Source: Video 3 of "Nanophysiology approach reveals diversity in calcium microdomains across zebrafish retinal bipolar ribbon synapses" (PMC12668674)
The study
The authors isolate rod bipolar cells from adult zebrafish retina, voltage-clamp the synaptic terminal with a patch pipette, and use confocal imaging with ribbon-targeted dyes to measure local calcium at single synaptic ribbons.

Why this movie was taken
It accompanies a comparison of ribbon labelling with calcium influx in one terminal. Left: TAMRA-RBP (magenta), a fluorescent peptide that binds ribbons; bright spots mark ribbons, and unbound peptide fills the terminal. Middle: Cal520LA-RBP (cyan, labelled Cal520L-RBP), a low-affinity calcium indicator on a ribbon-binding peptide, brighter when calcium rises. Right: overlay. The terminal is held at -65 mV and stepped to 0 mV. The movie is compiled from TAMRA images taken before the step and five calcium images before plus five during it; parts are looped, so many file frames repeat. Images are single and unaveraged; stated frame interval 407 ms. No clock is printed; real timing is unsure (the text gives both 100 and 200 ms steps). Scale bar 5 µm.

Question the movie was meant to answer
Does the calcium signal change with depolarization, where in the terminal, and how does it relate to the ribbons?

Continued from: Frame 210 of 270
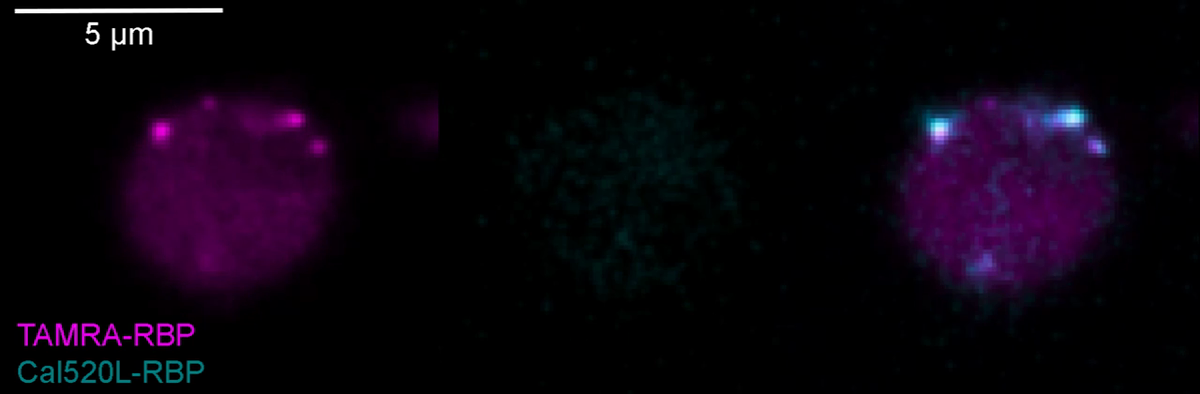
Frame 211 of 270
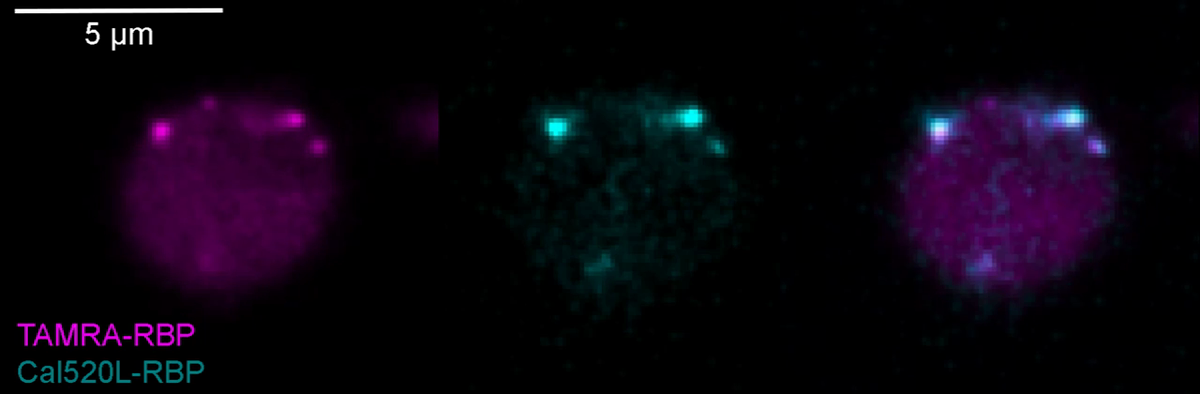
The terminal shows no second calcium response: the calcium panel has caught up with the overlay and replays the depolarized image, with Cal520LA-RBP bright at the two strong ribbons, weaker at their neighbour, along the tail and near the opposite edge. A halo surrounds the strong ribbons and reaches about 0.7 µm, well beyond the blur of the same ribbon in TAMRA-RBP. It probably comes from calcium reaching unbound indicator nearby, although the saturated centre makes a strict comparison difficult. Farther away the whole cytoplasm is raised to about 1.8 times rest.

Only this image has strong hot spots, although the description gives five during the step; the other four must be the images that followed, with a raised cytoplasm and weak ribbon spots. If they were truly at 0 mV, calcium at the ribbons would have collapsed despite continued depolarization, which is unlikely because calcium currents in rod bipolar terminals show little calcium-dependent inactivation (PMC7808332, mouse). A 100–200 ms step is also too short to span five images 407 ms apart. This supports brief entry, then fast loss at the ribbons and slow loss from the cytoplasm, in a single trial.

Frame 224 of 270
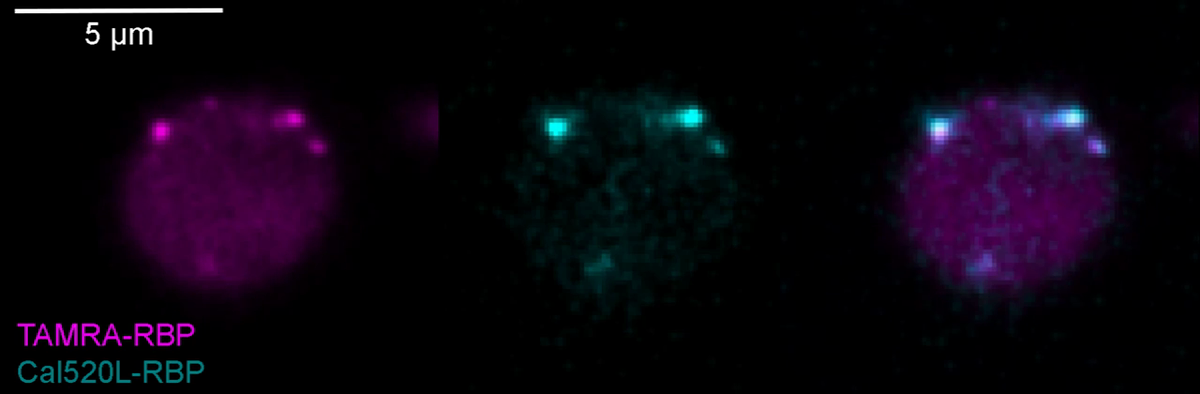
The terminal shows no new calcium response. Cal520LA-RBP is still the same depolarized image, bright at the two strong ribbons, weaker at their neighbour, along the tail and near the opposite edge, so the steady glow says nothing about how long the channels stay open.

Only TAMRA-RBP changes, to the same image that appeared at the end of the response in the first run. The ribbons hold their places at the edge. The weak spot near the opposite edge and the tail are both present, and their small changes in brightness are within the variation among the other TAMRA-RBP images. As a replay this adds no independent support for ribbons there.

The tail's calcium signal could come from entry at a second ribbon near the edge of focus, or from calcium spreading from the bright ribbon beside it. The spot near the opposite edge has no bright ribbon next to it, so its rise is harder to explain without local entry.

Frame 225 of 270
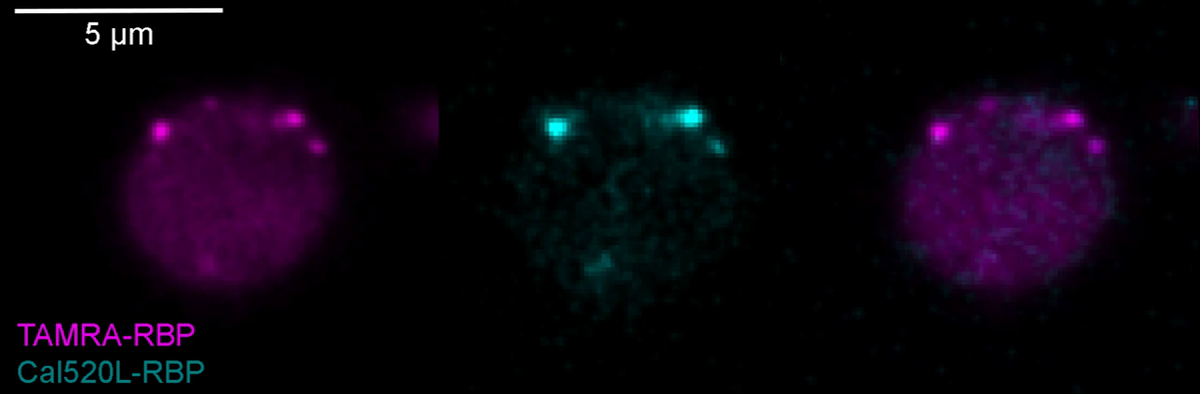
The terminal is shown just after the step to 0 mV, in the replay: its ribbon hot spots disappear together, but its cytoplasm stays raised. In the overlay, Cal520LA-RBP falls at all three clear ribbons and the tail, and the patch near the opposite edge falls to a trace. The calcium panel still holds the depolarized image, so the panels are out of step again. The likely cause is channel closure at -65 mV, which lets the local calcium diffuse away and bind buffers; pumps and exchangers probably work more slowly.

This is the image in which, in the first run, the interior was still about 1.8 times as bright as at rest. The interior does not brighten further as the ribbons dim, so calcium had probably already spread through the terminal by the time the depolarized image was taken.

TAMRA-RBP still marks the ribbons, but its brightness hides weak calcium signal there. The calcium panel is the better test.

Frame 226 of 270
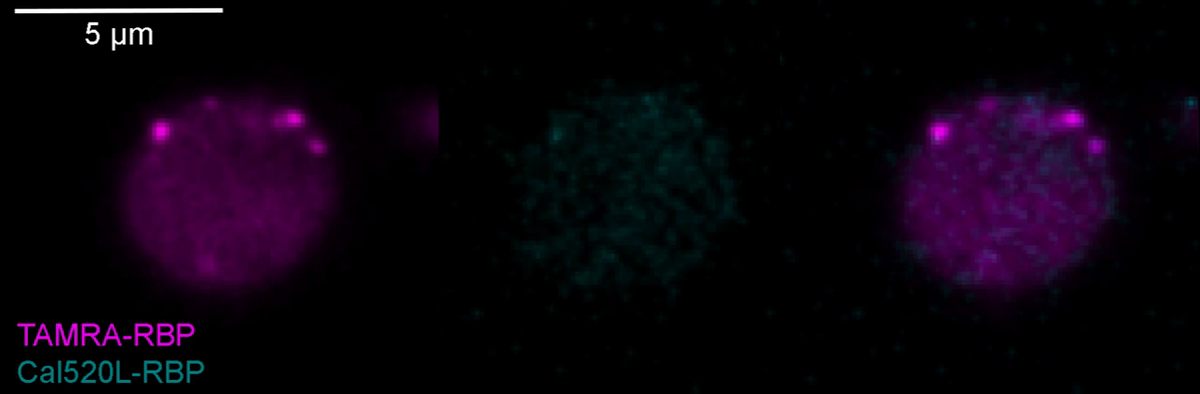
Calcium near the terminal's ribbons has fallen steeply, while calcium in the cytoplasm remains high. Without TAMRA-RBP covering it, Cal520LA-RBP shows only weak signal at the ribbons and a trace near the opposite edge, but the interior is about 1.8 times its resting brightness, as in the depolarized image. It is still the same single trial.

Once channels close, the steep calcium gradient at a ribbon should collapse within milliseconds, far faster than one image interval. What is left is calcium shared across the terminal, which diffusion cannot remove; buffers hold it, and pumps, exchangers and mitochondria must clear it. A raised general level of this kind could keep acting after the brief ribbon signal, for example on vesicle supply, which calcium speeds in photoreceptor terminals (PMC4600400). This movie does not test that.

A weak spot remains at the most strongly labelled ribbon. That ribbon also showed enrichment before the step, so bound indicator reporting the residual calcium fits well.

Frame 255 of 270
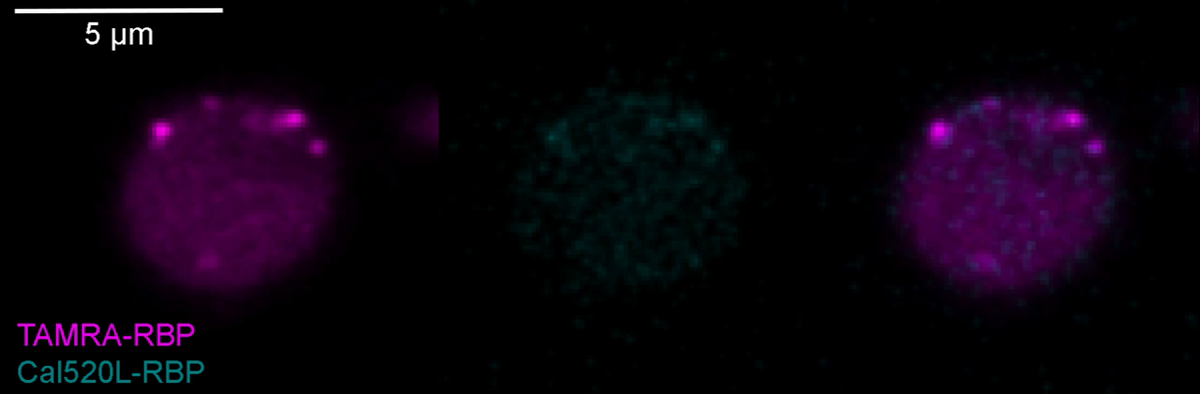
The terminal is still partway through recovery, probably with its channels mostly closed again at -65 mV. The next Cal520LA-RBP image shows faint spots at all three clear ribbons, far below the response at 0 mV, over a cytoplasm about 1.6 times its resting level. The newest overlay looks weaker at the ribbons, but TAMRA-RBP masks them. This replays the sequence from the first run, so it is the same trial and not a second fluctuation.

Faint signal at several ribbons, stronger than before the step while the cytoplasm is also raised, suggests that ribbon-bound indicator is reporting residual calcium. Two of the three ribbons look brighter here than in the preceding image; with single images, noise could account for that, though a few channel openings cannot be excluded.

Grains inside the terminal do not grow or spread, so there is no sign of store release. In other ribbon synapses, the period after a stimulus lets vesicles refill the ribbon, but neither dye reports that here.

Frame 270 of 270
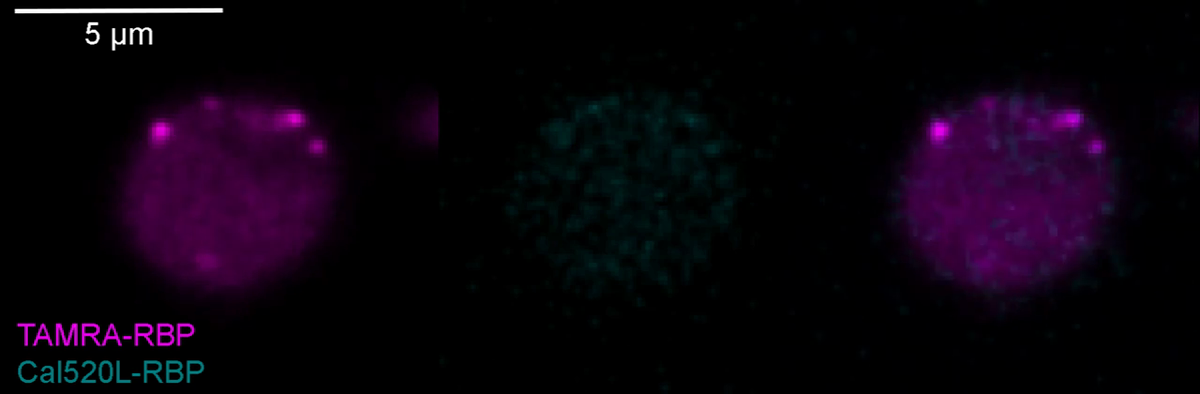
The terminal ends before it has fully recovered. In the calcium panel the cytoplasm is still about 1.5 times its resting level, and faint Cal520LA-RBP spots remain at the three clear ribbons, most likely bound indicator reporting residual calcium, with most channels probably closed at -65 mV. The newer overlay image looks weaker at the ribbons, but TAMRA-RBP hides faint signal there. The streaks inside the terminal match those in the first run, so this is the same recovery replayed.

Across the movie, calcium shows two components. At the TAMRA-RBP-labelled ribbons it rises steeply in one distinct image and is largely gone in the next, as expected for entry through nearby channels. Throughout the cytoplasm it rises much less and then declines slowly over the following images, as expected for calcium held by buffers until it is pumped out. Bound indicator exaggerates the ribbon signal and the low-affinity dye under-reports the cytoplasm, so their true sizes cannot be compared. Neither dye reports vesicle release, and this remains one trial.

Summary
This rod bipolar terminal keeps ribbons at its edge, where they hold vesicles near release sites. TAMRA-RBP marks three clear ribbons and several weaker candidates, which stay in place in images taken before the step. At rest (frames 1–59), Cal520LA-RBP is dim, consistent with channels mostly closed at -65 mV; only the most strongly labelled ribbon shows a faint enrichment. In the depolarized image (overlay from frame 60, calcium panel 61–75), calcium rises sharply at two ribbons, less at their neighbour, and more weakly along a tail and near the opposite edge. The cytoplasm rises too, to about 1.8 times its resting brightness more than 1 µm from any ribbon. Entry through L-type channels near ribbons, with buffered calcium spreading inward, would explain this. From frame 76 the ribbon hot spots have collapsed, but the cytoplasm stays raised, falling only to about 1.5–1.6 times rest over four images. If the images are consecutive, the ribbon signal fell within about 407 ms, while the cytoplasm was still high about 1.6 s later. The ten-image sequence restarts at frame 136 in the calcium panel with resting images, so the response at 210–225 and what follows are replays of one trial. File frames do not give real time.

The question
Yes, the calcium signal changes with depolarization. It rises most at TAMRA-RBP-labelled ribbons on the terminal's edge, and more weakly throughout the cytoplasm. Frames 51 and 61 show the contrast; 76, 104 and 120 show the ribbon signal mostly gone while the cytoplasm remains raised; 136 shows the resting level again because the loop restarts. Strong ribbon labelling with little calcium signal at rest argues against bleed-through, and unchanged noise outside the cell argues against a change in detector gain.

The answer is clear for where this indicator brightens, but partial for calcium itself. The indicator binds ribbons, which exaggerates them, and its low affinity under-reports the cytoplasm. Channels were not labelled or blocked. Only one distinct image shows strong hot spots; the five images described as during the step are probably that one plus four after it.

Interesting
1. The ribbon signal and the cytoplasmic signal recover at different speeds (high confidence that the cytoplasm stays raised, moderate in the cause). In photoreceptor terminals, weak buffering lets calcium spread and slows its recovery, while strong buffering confines it (PMC4600400). Repeating the step with different EGTA concentrations in the pipette, and following recovery for several seconds, would test this.

2. The ribbons respond unequally, and the faint edge spot does not respond above its surroundings. Channel number may differ between ribbons, but dye loading, focus and saturation could explain this (moderate confidence in the difference, low in the cause). Unsaturated, repeated line scans with a free calcium dye, followed by channel and RIBEYE staining, would test it.

3. The tail and the weak spot near the opposite edge also brighten at 0 mV. They may be small or out-of-focus ribbons (moderate confidence for the opposite-edge site, lower for the tail, which lies beside a bright ribbon). The study's electron-microscopy reconstruction of a terminal shows ribbons of varied size over its whole surface, which makes this plausible. A z-stack, then electron microscopy of the same terminal, could identify them.

4. A patch inward of the two neighbouring ribbons is close to twice as bright as the rest of the interior in every resting image, where TAMRA-RBP is dimmest (high confidence in the patch, low in its identity). A mitochondrial dye, and imaging before the indicator is loaded, could tell an organelle's own light from uneven indicator.

